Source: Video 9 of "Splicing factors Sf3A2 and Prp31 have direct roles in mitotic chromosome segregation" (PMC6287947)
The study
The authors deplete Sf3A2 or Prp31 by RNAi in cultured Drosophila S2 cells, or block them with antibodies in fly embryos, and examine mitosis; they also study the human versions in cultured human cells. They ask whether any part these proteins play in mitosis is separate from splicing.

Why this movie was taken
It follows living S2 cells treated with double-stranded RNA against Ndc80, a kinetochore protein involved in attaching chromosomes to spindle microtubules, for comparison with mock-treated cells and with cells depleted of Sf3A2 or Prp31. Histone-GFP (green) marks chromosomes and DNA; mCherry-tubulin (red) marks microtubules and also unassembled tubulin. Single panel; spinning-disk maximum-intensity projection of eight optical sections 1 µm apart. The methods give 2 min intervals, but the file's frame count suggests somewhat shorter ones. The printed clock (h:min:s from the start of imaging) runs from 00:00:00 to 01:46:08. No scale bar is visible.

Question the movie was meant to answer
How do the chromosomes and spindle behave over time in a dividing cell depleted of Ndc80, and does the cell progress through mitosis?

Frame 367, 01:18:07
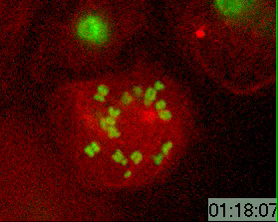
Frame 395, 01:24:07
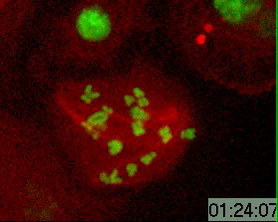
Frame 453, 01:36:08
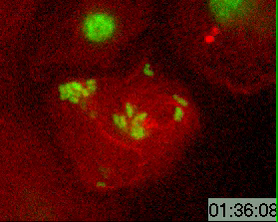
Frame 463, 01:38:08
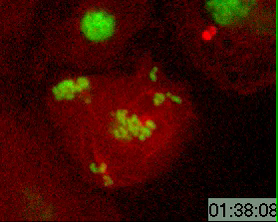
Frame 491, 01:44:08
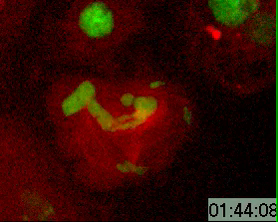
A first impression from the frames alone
Near-synchronous sister separation across the cell after about 85 min without any chromosome plate. Seen: four-lobed chromosomes at 01:24 become V shapes and parallel rods by 01:28-01:30, and single thin rods by 01:34-01:36. Chromosomes far from the spindle change in the same window as those beside the poles. Established: unattached kinetochores normally keep the checkpoint on, and reports disagree on whether it works without Ndc80. Inference: the simultaneity suggests a diffusible trigger (separase, through slippage or checkpoint release) rather than chromosome-by-chromosome cohesion fatigue. The long delay argues against complete loss of the checkpoint. A slow decay with a sharp end may be why different studies disagree.

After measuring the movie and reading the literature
Scattered chromosomes mostly split together before mitotic exit
In one filmed fly cell depleted of Ndc80, chromosomes that never lined up stayed as joined pairs for about half an hour, then most of those that could be followed came apart within about four to six minutes, shortly before the cell began to leave mitosis.

The decisive tests cannot be run here: this living cell carries no cyclin B, checkpoint-protein or centromere marker, and separase was not blocked. It is also one cell. What follows is what the chromosomes show.

When a cell divides, each duplicated chromosome is held as a pair of sisters until a cell-wide signal cuts the link. Normally attachment to the spindle comes first. In this fly cell, short of the attachment protein Ndc80, the chromosomes never line up.

The observation mostly holds. The file is 53 images at 2 min intervals, padded with repeats. Until 86 min the scattered chromosomes are four-lobed pairs; only 2 of 73 isolated objects scored from 66 min are rod-like. From 92 to 98 min it is 11 of 18. First V shapes appear at 88 min, when two isolated chromosomes are still four-lobed, so those that resolve change over about 4-6 min. The best single rods carry about half the original signal, but the median of all isolated objects falls only 25%. One body keeps pair-like brightness to 102 min and may not have split, and clumps at the poles cannot be scored. So 'most that can be followed', not 'all'. The control cell splits its plate between two consecutive frames.

Chromatids then gather in groups and the chromatin smooths over 8-10 min, as in the control. Smoothing alone is not proof of exit, since clustering produced a similar fall in the arrested Prp31 cell, but the merged, rounded masses here resemble telophase. The paper's fixed cells with decondensed chromatin have lost cyclin B and BubR1. Together this favours a cell-wide anaphase trigger over slow wearing-out of cohesion, which in human cells is uncoordinated and leaves cells in mitosis. The trigger is inferred.

The wider claim is weaker. The delay is about 84 min from nuclear breakdown against about 50 in one control, and a third of Ndc80 remains. That argues against complete checkpoint loss, but no slow decay was measured, and one cell cannot settle why studies disagree.

The paper already reports that 10 of 14 cells scatter and then decondense, and proposes a weakened checkpoint. Its printed stills skip from 01:24 to 01:46 and it says sister separation in fixed figures could not be assessed. Anaphase after scattering was reported for fly Ndc80 in 2007, and gradual cyclin B loss before anaphase with unaligned chromosomes in Cenp-meta mutants. What is left is the timing of one step in one cell. A cyclin B reporter with a centromere marker, filmed every 20-30 s, would test it.

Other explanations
1. Cohesion fatigue or other uncoordinated loss, wholly or in part (about 15%). For: delay, a 4-6 min spread, and one body that may stay paired to 102 min. Against: in human cells fatigue follows biorientation under pulling force, leaves plate sisters paired, and cells persist long-term in mitosis (PMC3149067); here chromosomes never align, many change within 2-3 frames, and the cell reorganises within about 10 min. The Sf3A2 and Prp31 cells are imperfect controls: the Sf3A2 cell sheds a chromosome from its plate late on.
2. Residual Ndc80 eventually satisfying the checkpoint rather than a weakened checkpoint: not separable here and included in the 75%. Against: no plate ever forms.
3. Rotation or projection making X shapes look like rods (about 4%). Against: narrow objects are 2 of 73 before and 11 of 18 after, in varied orientations; the best rods have about half the signal. For: the median brightness fall is only 25%.
4. Bleaching, focus or threshold change (about 2%). Against: total GFP recovers by 98 min.
5. Damage or dying cell (about 4%). Against: grouping and telophase-like chromatin; not tested with a marker.

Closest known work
Nearest in mechanism: PMC4058087 (opened in passages), Drosophila Cenp-meta mutant neuroblasts: anaphase with unaligned BubR1/Mad2-positive kinetochores after gradual cyclin B decline; premature sister separation in colchicine. It already contains the cyclin B test proposed by the first reader. Differs: protein, cell type, shorter delay.
Nearest in experiment: PMC1868777 (opened), Ndc80 RNAi in fly cells: 94% scattered chromosomes, yet cells reach anaphase, and the checkpoint is suspected inactive. Fixed cells, no timing of separation.
Contrast: PMC3149067 (opened in passages), uncoordinated cohesion loss in arrested human cells.
PMC2525683: search abstract only. Feijao 2013: cited by the source, not found in the open library.
Left as new: only the timing, in 1 cell, of sister separation between scattering and decondensation.

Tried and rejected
Whole-mask mean width and object counts: chromosomes touch. Ellipse minor axis: mis-scores bent or end-to-end rods, so I added inscribed width; it raises the number of rods but still leaves 7 of 18 unscored as rods. Search for single rods before 88 min: narrow candidates at 64, 66 and 72 min, at least one dim and out of focus, none persisting. Ordering by distance from poles: too few chromosomes. Texture as a test for exit in the Sf3A2 and Prp31 movies: not specific, as it also falls in the Prp31 cell when chromosomes cluster; my earlier statement of no sustained fall was wrong. Embryo movies 4-8 not opened: different system and no Ndc80 RNAi.

